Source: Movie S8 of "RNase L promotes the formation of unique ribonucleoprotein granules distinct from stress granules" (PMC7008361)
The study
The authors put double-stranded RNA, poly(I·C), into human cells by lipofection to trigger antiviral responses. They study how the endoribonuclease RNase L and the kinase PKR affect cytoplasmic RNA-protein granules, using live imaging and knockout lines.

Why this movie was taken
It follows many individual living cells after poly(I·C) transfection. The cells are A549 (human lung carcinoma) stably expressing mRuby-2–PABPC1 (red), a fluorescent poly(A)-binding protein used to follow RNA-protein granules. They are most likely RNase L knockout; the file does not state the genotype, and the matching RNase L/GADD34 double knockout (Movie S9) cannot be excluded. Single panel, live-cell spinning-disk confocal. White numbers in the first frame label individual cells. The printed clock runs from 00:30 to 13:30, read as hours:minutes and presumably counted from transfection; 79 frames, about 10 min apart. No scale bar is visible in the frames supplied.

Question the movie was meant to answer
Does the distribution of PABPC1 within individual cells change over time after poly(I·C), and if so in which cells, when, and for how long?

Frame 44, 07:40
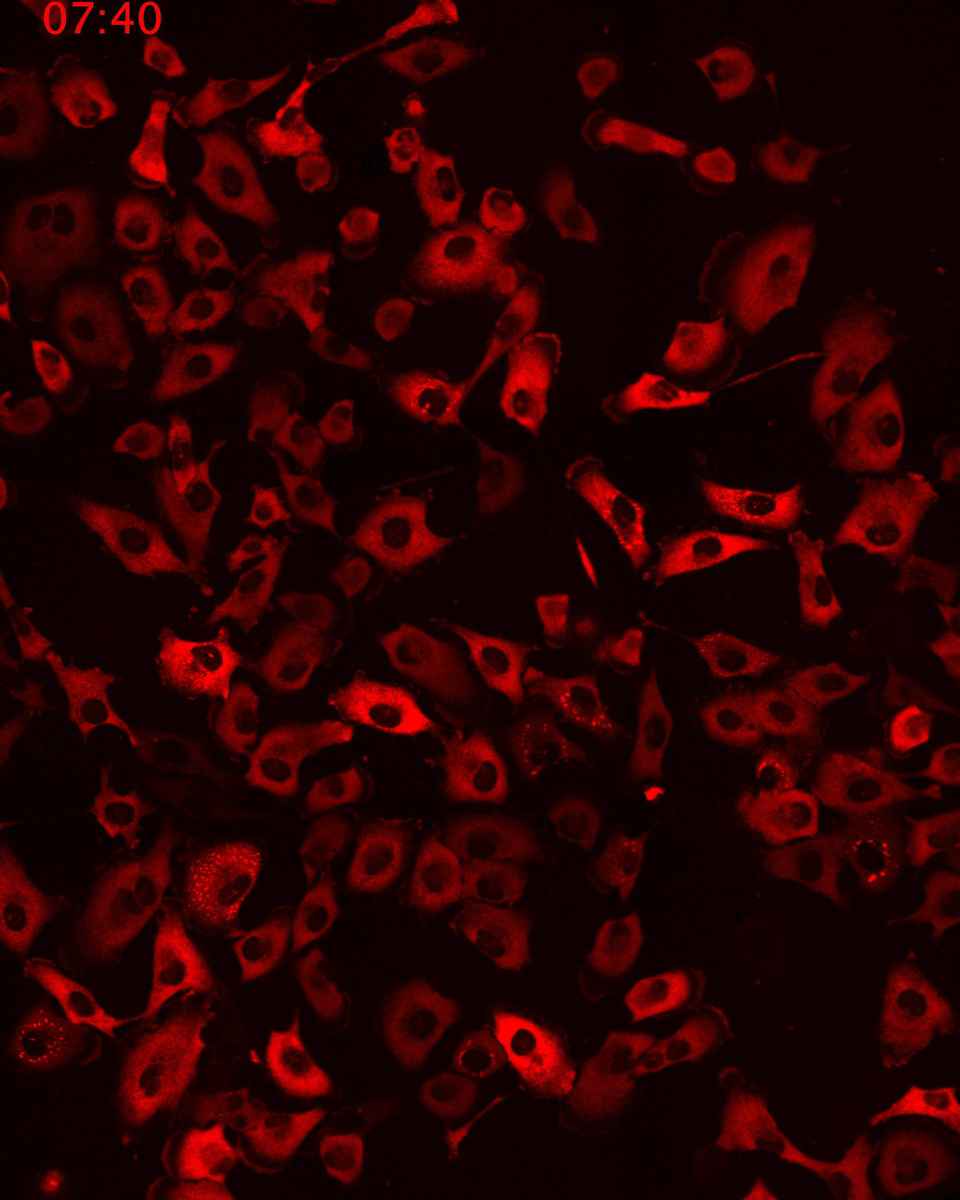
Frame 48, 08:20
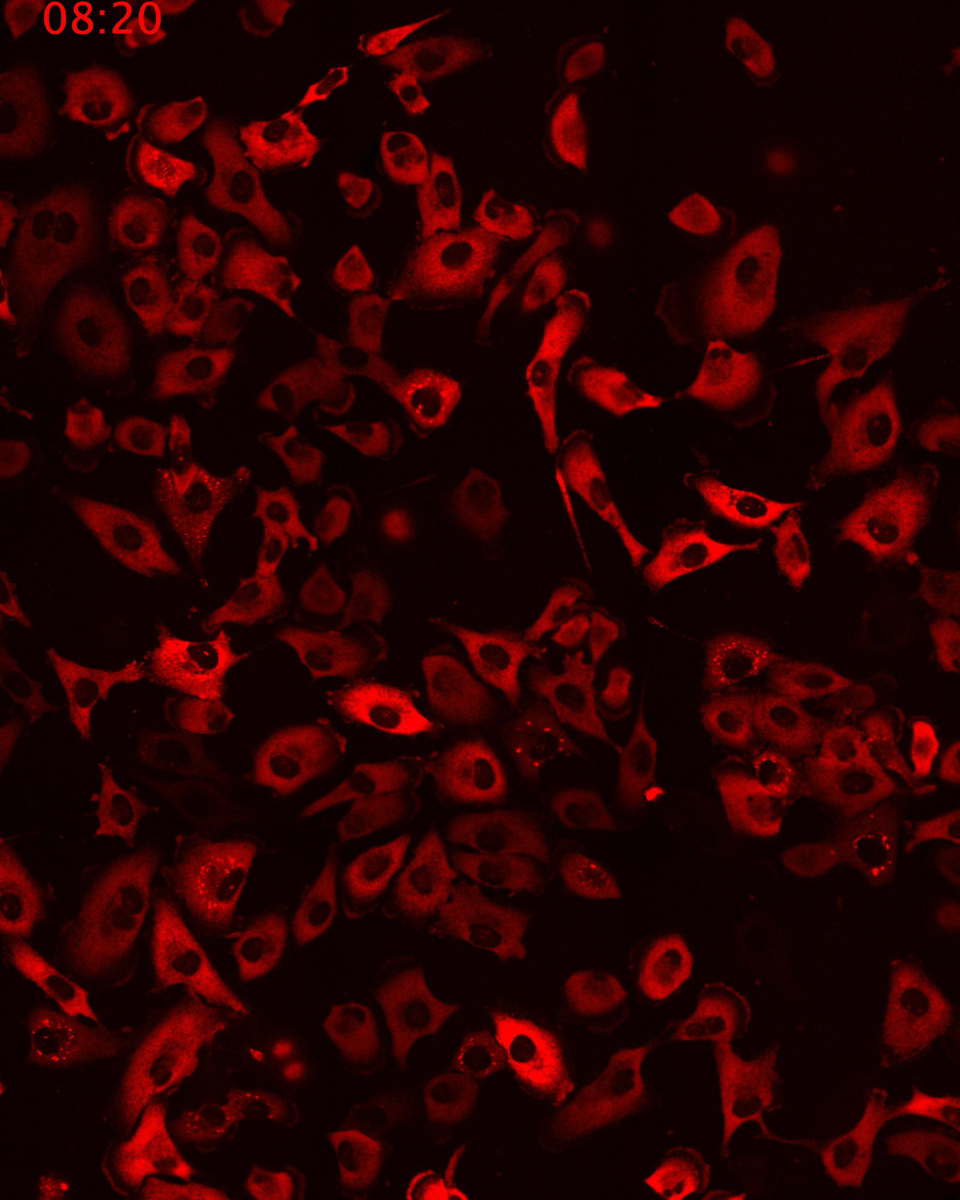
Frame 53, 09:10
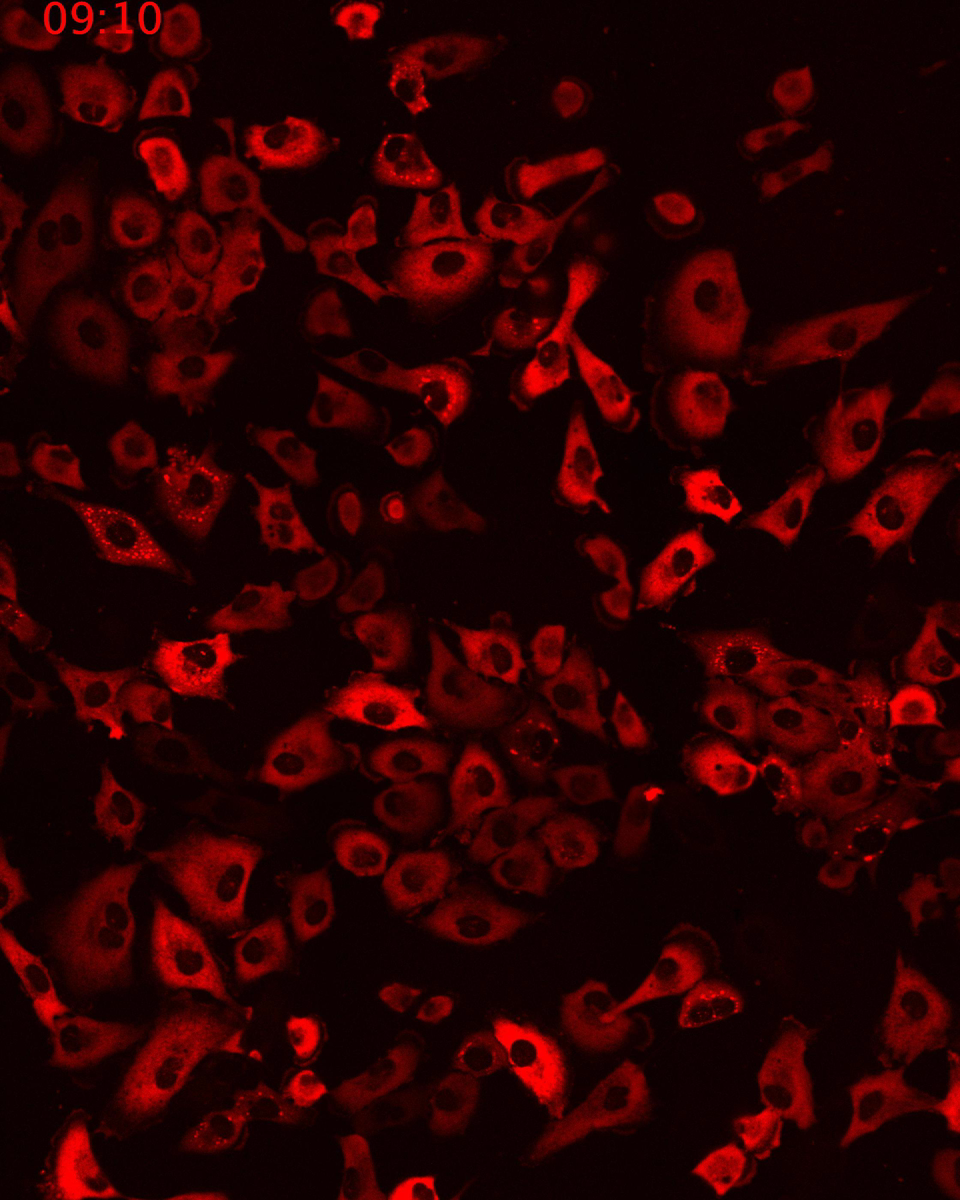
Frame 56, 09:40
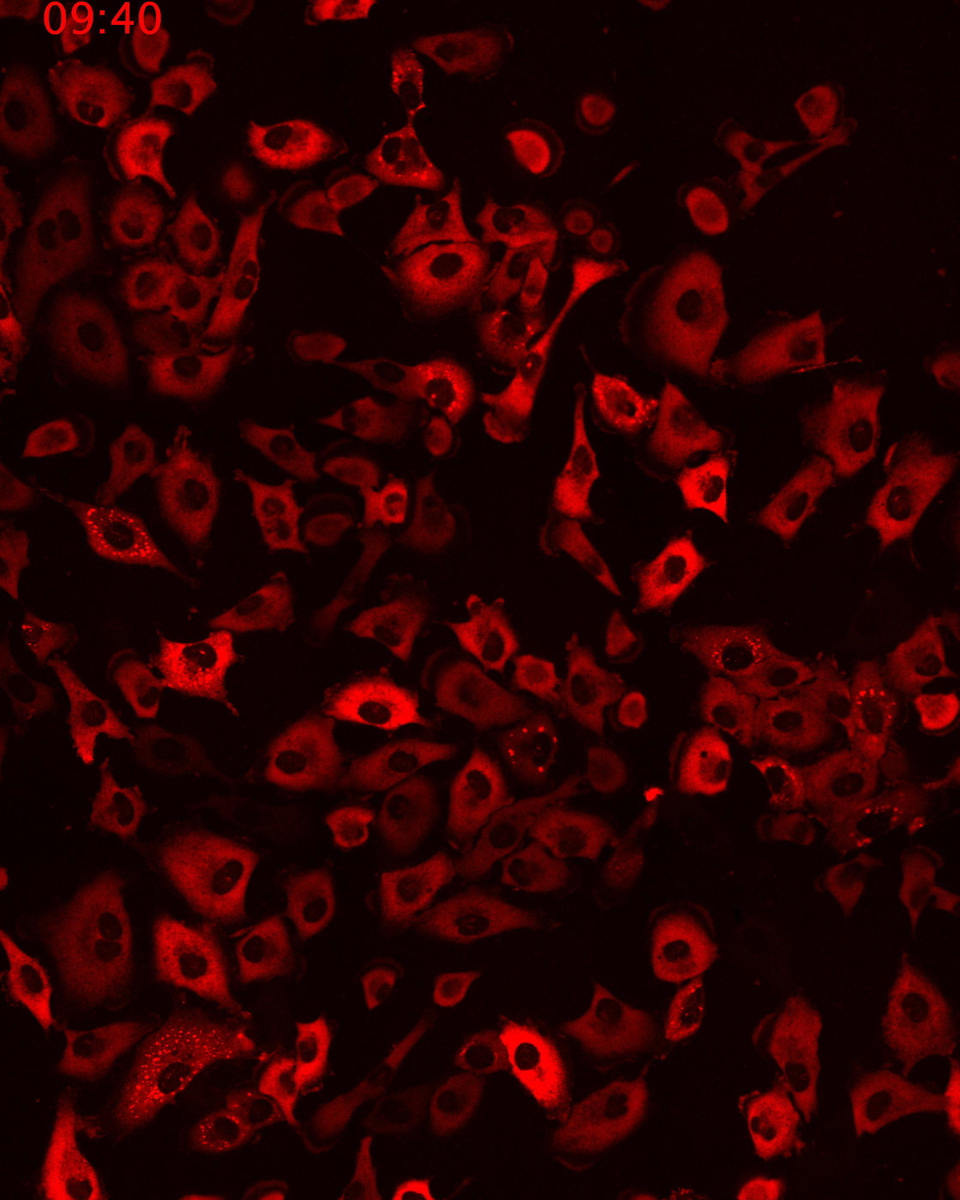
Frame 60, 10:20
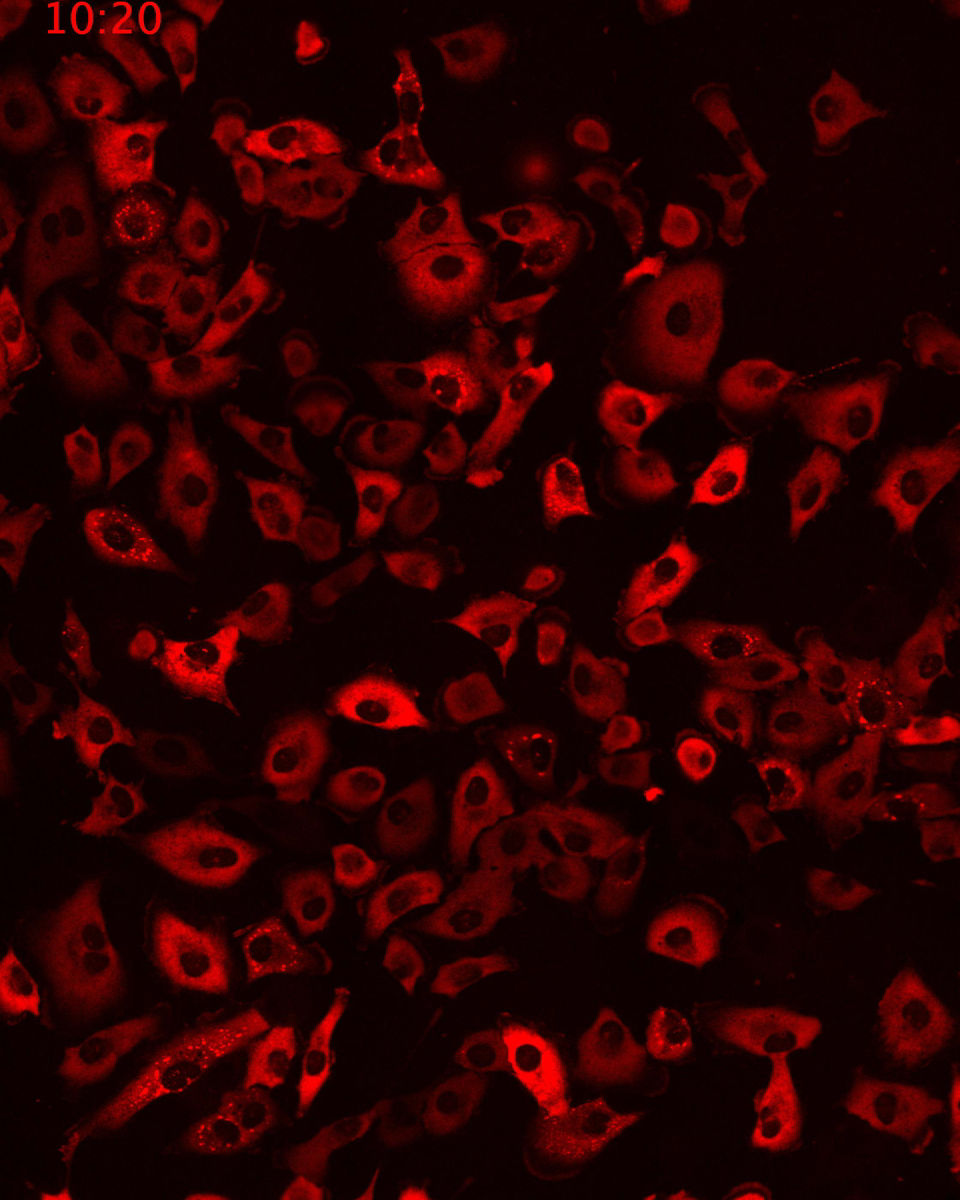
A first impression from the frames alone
A granule episode coincides with two fresh daughters rejoining into one multinucleate cell, which later relapses as a unit. Seen: a binucleate cell divides around 07:20. Both daughters become granular at 08:50-09:00, a thin bridge is visible from about 09:20, and it widens by 10:20. The daughters merge as the granules fade (10:50-11:00), and the single triangular cell is granular throughout again at 12:20. Known: abscission is often completed an hour or more after furrowing. Inference: a translation block during this window could starve the cell of short-lived abscission factors and let cytokinesis regress, so the antiviral response would create polyploid cells. The mother was already binucleate, so a pre-existing cytokinesis defect is the main alternative.

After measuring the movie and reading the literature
Granule-filled sister cells rejoin into one cell
In one division, a cell with an abnormal nucleus made two unequal daughters that filled with stress granules and became one multinucleate cell again; another pair in the same dish rejoined with no granules visible by eye and another granular pair stayed apart, so nothing here shows that granules cause rejoining.

The proposed cause could not be tested: these files have one PABPC1 channel, no membrane or midbody marker and no mock or PKR-knockout field that I opened. What can be checked is the event and whether granules and rejoining go together.

The event is real, in 1 of 33 divisions followed. The mother, labelled cell 48, already had a multi-lobed nucleus in frame 2. It split unequally at 07:20 into a small mononucleate daughter and a large one with several nuclei. Granules appeared in the small daughter at 08:50 and the large one at 09:00. For about 70 minutes no signal above background joined the two; a bridge became visible at 09:20 and widened while granules persisted. Granules vanished at 10:50-11:00, the cytoplasms matched in brightness without a seam, and a second episode began in both halves in the same frame, 12:20. Shared cytoplasm is the best reading, though brightness diverged again later and no membrane is labelled.

Two other pairs argue against granules as the cause. D20 separated, touched an hour after furrowing and was one binucleate cell by two hours; discrete granules came only at 11:40. Its smoothness during merging is supported by number (1-6%), but before contact only by eye, and its mother had been granular over three hours earlier. D30 became granular within half an hour of dividing and stayed separate to the movie's end, about 100 minutes, one sister clearing its granules first. Granules are thus not always followed by rejoining, and visible granules are not always needed.

The counts settle nothing more. Of 30 scorable divisions, about 6 had a granular daughter within two hours and 1 rejoined (one uncertain); about 24 showed none and 1 rejoined. That is too few, and if anything leans towards the first reader's idea. Granules also precede the visible bridge by 20-30 minutes. Wild-type movie S6 has one tentative smooth rejoining; S9 has too few divisions to judge.

I favour late cytokinesis regression after an abnormal polyploid division, by coincidence during a granule episode: about 70%. The underlying defect is inferred, not seen. Late regression giving binucleate cells is established in human hepatocyte organoids, and stress-linked polyploidy has been filmed in cancer lines. Granule loss and return is what the source paper plots from this movie in Fig. 4G,H; I found no mention there of division or multinucleation. What remains new is one filmed coincidence. A membrane and midbody label with mock and PKR-knockout controls would decide it.

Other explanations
1. PKR translation block starves the bridge of abscission factors (about 12%). For: granules before bridge; 1 of about 6 granular v 1 of about 24 smooth pairs. Against: D20 rejoined with no visible granules; D30 stayed apart; granules arrive 90-100 min after furrowing, only 20-30 min before the bridge shows. Not tested.
2. Complete abscission, then fusion of neighbours (about 10%). For: no bridge detected at f47-53. Against: the link forms exactly between sisters; a thin bridge would be missed.
3. Overlap without shared cytoplasm (about 8%). Against: no seam, no additive brightness, same-frame second onset. For: no membrane marker, halves differ in brightness again from f72; sisters can also be synchronous.
4. Abnormal division promotes granules. Untestable here; many non-dividing cells form them.

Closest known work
Nearest opened: PMC11090133 (passages): human hepatocyte organoids furrow normally, then regress late to give binucleate cells (5-8% of M phases); polyploid M phases give two to four daughter nuclei. Same kind of regression; different cells, membrane and tubulin markers, no dsRNA.
PMC7008361 (source, opened): same cells; granule loss and return plotted; no division outcome found.
PMC6721694 (passages): heat-stressed cancer lines with cytokinesis failure, fusion, multipolar division; no granules in the passages read.
PMC4936369 and PMC9388085 (search openings only): Salmonella blocking cytokinesis; dsRNA-induced PKR condensates.
Left as new: only one filmed coincidence of a granule episode with regression. No paper tying dsRNA, PKR or stress granules to cytokinesis regression appeared in 8 searches, which cover open titles and abstracts only. A recalled paper on PKR in mitosis was searched for and not found, so not used.

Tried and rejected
Two automatic mitosis finders returned mostly flat interphase cells and were dropped. A third found the known division and others; 33 were followed by eye, not a complete census, so no rate was tested statistically. Same-frame onset of episode 2 as proof of fusion: rejected, since sisters can be synchronous. Granule fraction in the small upper daughter (35-39% at f46-47, 16-25% at f67-69) is high where crops look smooth, because the mask is small; whole-pair values were used instead. The same edge problem may explain D20's 8-9% at f43-46. In S9 the mitosis finder failed on the crowded bright field, so absence there means little.

